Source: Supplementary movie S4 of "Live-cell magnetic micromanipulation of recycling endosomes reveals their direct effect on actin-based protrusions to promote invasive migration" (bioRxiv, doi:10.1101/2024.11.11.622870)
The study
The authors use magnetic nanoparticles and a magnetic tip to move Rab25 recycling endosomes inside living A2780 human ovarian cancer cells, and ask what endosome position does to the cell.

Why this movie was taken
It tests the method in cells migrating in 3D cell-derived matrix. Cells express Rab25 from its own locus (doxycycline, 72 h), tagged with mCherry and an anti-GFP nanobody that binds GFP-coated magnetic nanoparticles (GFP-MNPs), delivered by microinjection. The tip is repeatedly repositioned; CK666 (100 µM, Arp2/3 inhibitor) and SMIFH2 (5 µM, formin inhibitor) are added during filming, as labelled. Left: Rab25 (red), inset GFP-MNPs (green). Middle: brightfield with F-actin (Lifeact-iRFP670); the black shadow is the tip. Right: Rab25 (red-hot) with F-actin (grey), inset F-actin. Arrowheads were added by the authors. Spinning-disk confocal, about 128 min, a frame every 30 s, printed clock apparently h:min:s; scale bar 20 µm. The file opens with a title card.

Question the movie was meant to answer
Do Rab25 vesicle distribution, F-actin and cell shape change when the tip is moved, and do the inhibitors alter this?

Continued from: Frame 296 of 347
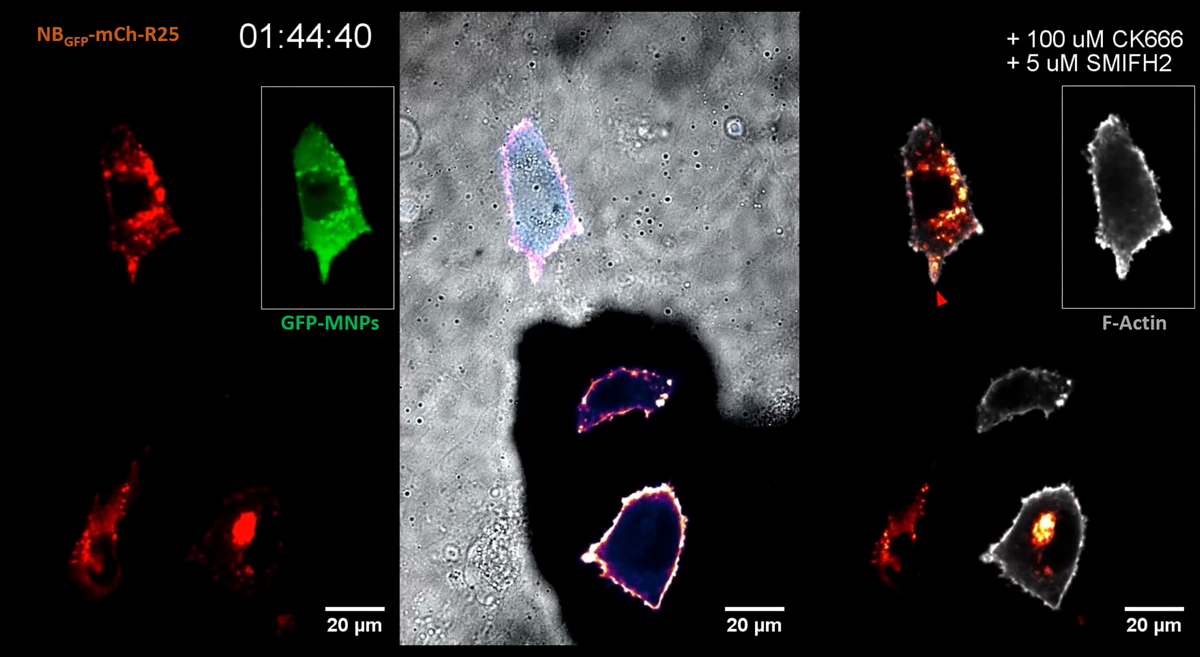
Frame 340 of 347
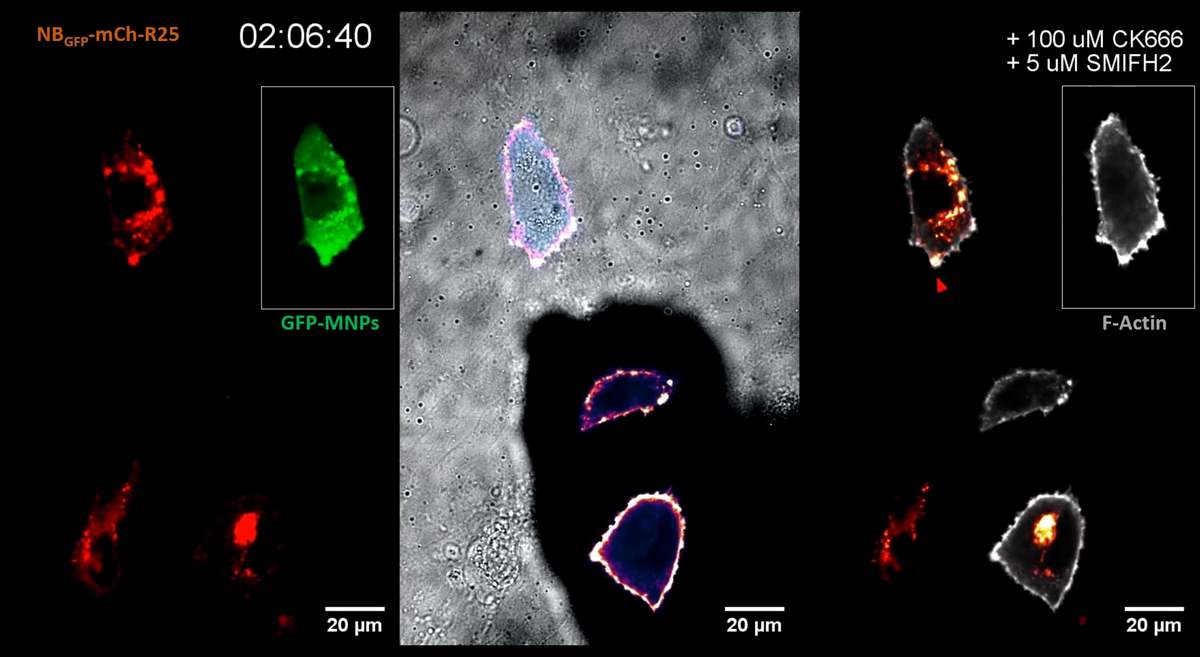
The injected cell loses its magnet-facing protrusion under combined CK666 and SMIFH2. Over 22 minutes the F-actin spike shortens gradually by about 5–6 µm, somewhat faster in the second half, to a rounded, actin-bright knob, and the side corner draws in by about 2 µm. The magnet meanwhile creeps a few micrometres toward the cell, so its withdrawal is not the cause, and passive stretching now explains the spike less well. The spike had lasted about half an hour in CK666 but was already receding slightly before SMIFH2, so the drug may have deepened a retraction rather than started it. Formin-driven assembly probably helped to replace filaments lost to turnover; elsewhere, filopodia that keep growing when pulled depend on formins and myosin IIA (PMC6689027). SMIFH2 also inhibits myosins (PMC8121067), and longer CK666 exposure remains possible.

GFP-MNPs become brighter again in this end, about twice the far end, and Rab25 is concentrated in the knob, perhaps because the process has collapsed around them. Vesicles near the magnet evidently cannot sustain protrusion here.

The larger neighbour also rounds, shrinks by nearly a tenth in area and draws in corners by about 2–3 µm while its Rab25 stays mainly juxtanuclear, and the smaller one shrinks a little, suggesting a general drug effect rather than a magnet-specific one.

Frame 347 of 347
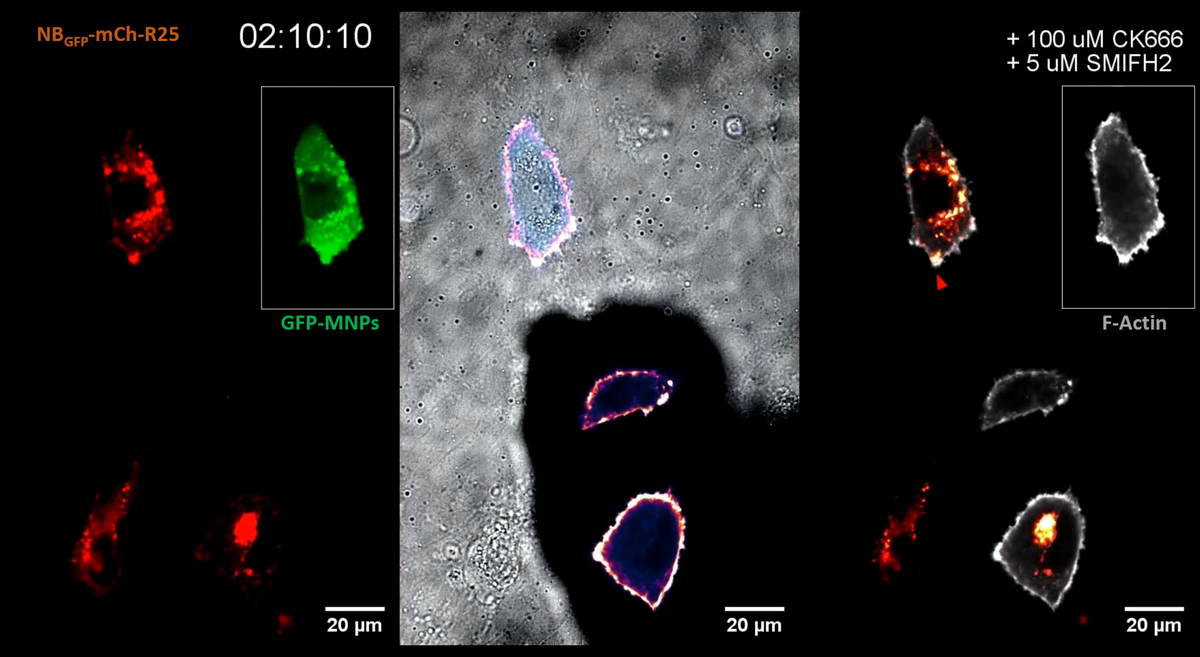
The injected cell has settled into its retracted state: with Arp2/3 and formins both inhibited and the magnetic tip steady about 16 µm away, it does not regrow a protrusion over these last three and a half minutes. The actin-bright knob and side corner neither extend nor shorten appreciably, and the cortex keeps its beads, so the remaining filaments are probably stable or turning over slowly. Rab25 stays in the knob, along the tip-side flank and beside the nucleus, and GFP-MNPs do not shift.

The neighbours hold their outlines too, while small Rab25 puncta below the larger one's main cluster change arrangement slightly, suggesting vesicles can still move even though cell edges are quiet.

Over the whole movie, Rab25 did relocate: about a tenth of it lay on the tip-side flank at the start and more than a third does now, and particles filled and left the old front as the magnet moved. Yet most Rab25 gathered on a flank that grew no protrusion. Growth toward the magnet under CK666 and its loss by the end of SMIFH2 treatment fit a formin-dependent protrusion, but without drug washout or a particle-free control, Rab25 position as the cause remains plausible rather than shown.

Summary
Rab25 endosomes return cargo to the plasma membrane, while actin assembly and contraction shape the cell's protrusions. The magnet tests whether endosome position instructs that actin. From 00:00 to 00:12, before the tip entered, the injected cell had Rab25 on both sides of its nucleus and extended a thin actin process. With the tip about 20 µm away (00:14:50 to about 00:41), GFP-MNPs accumulated in this process, Rab25 gathered on the tip-side flank, and the process lengthened by about 3 µm. After the tip swept over the cell (00:42:52), the process shrank by about 4 µm and lost particles, while the opposite apex advanced about 1–1.5 µm by 00:52:46 and 2–3 µm more by 01:01. CK666 was labelled from about 01:00. With the tip back near the old stub (01:03:58), an F-actin spike grew about 3 µm by 01:26, stalled, and receded by about 1 µm shortly before 01:41. With SMIFH2 added (both labelled from 01:41:40), it shortened 5–6 µm more by about 02:07 and had not regrown at 02:10:10.

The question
The movie answers partly. Rab25 and particle distribution do change. The tip-side flank's share of Rab25 rises from about 13% (frame 103) to 28% (163) and 37% (204) while the opposite flank stays near 5% or less, and GFP-MNPs fill the old front (110–163) then fade from it when the tip moves (167–204). F-actin and shape also change after tip moves: growth switches to the marked apex (167–204), then returns to the magnet-facing stub under CK666 (214–258). The link is loose, however. The Rab25-rich flank grows no protrusion except a corner, the apex advances without visible Rab25 loading, and probably uninjected neighbours make comparable or larger changes (154, 204). The inhibitor result suggests that the spike does not need Arp2/3 and is not maintained after SMIFH2 (296–347). But slight recession began before SMIFH2, and its myosin effects, longer exposure and the neighbours' rounding prevent a firm conclusion from one cell.

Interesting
The GFP-MNP signal changes from nearly uniform (frame 103) to speckled (347), increasingly overlapping Rab25, which becomes coarser, and the nucleus becomes dented beside the flank cluster. Particles carrying many GFPs may cross-link endosomes, impairing traffic as well as moving them. Fairly sure of the change, unsure of the cause; compare particles without a magnet and measure cargo recycling.

The smaller neighbour shows almost no Rab25 yet makes prominent F-actin spikes (frame 110). Rab25 may be dispensable for spikes but matter for longer, directed protrusions. The low signal is clear unless the cell's Rab25 lies out of focus; the interpretation is speculative. Compare Rab25-knockout and induced cells in matrix.

Both Lifeact-labelled neighbours end smoother and smaller, with a nearly continuous cortical rim (frame 347) instead of spikes. Actin freed from protrusions may join a contractile cortex. Fairly sure of the smoothing, less of drug causation; test with vehicle, single drugs, washout, a more selective formin block and myosin imaging.

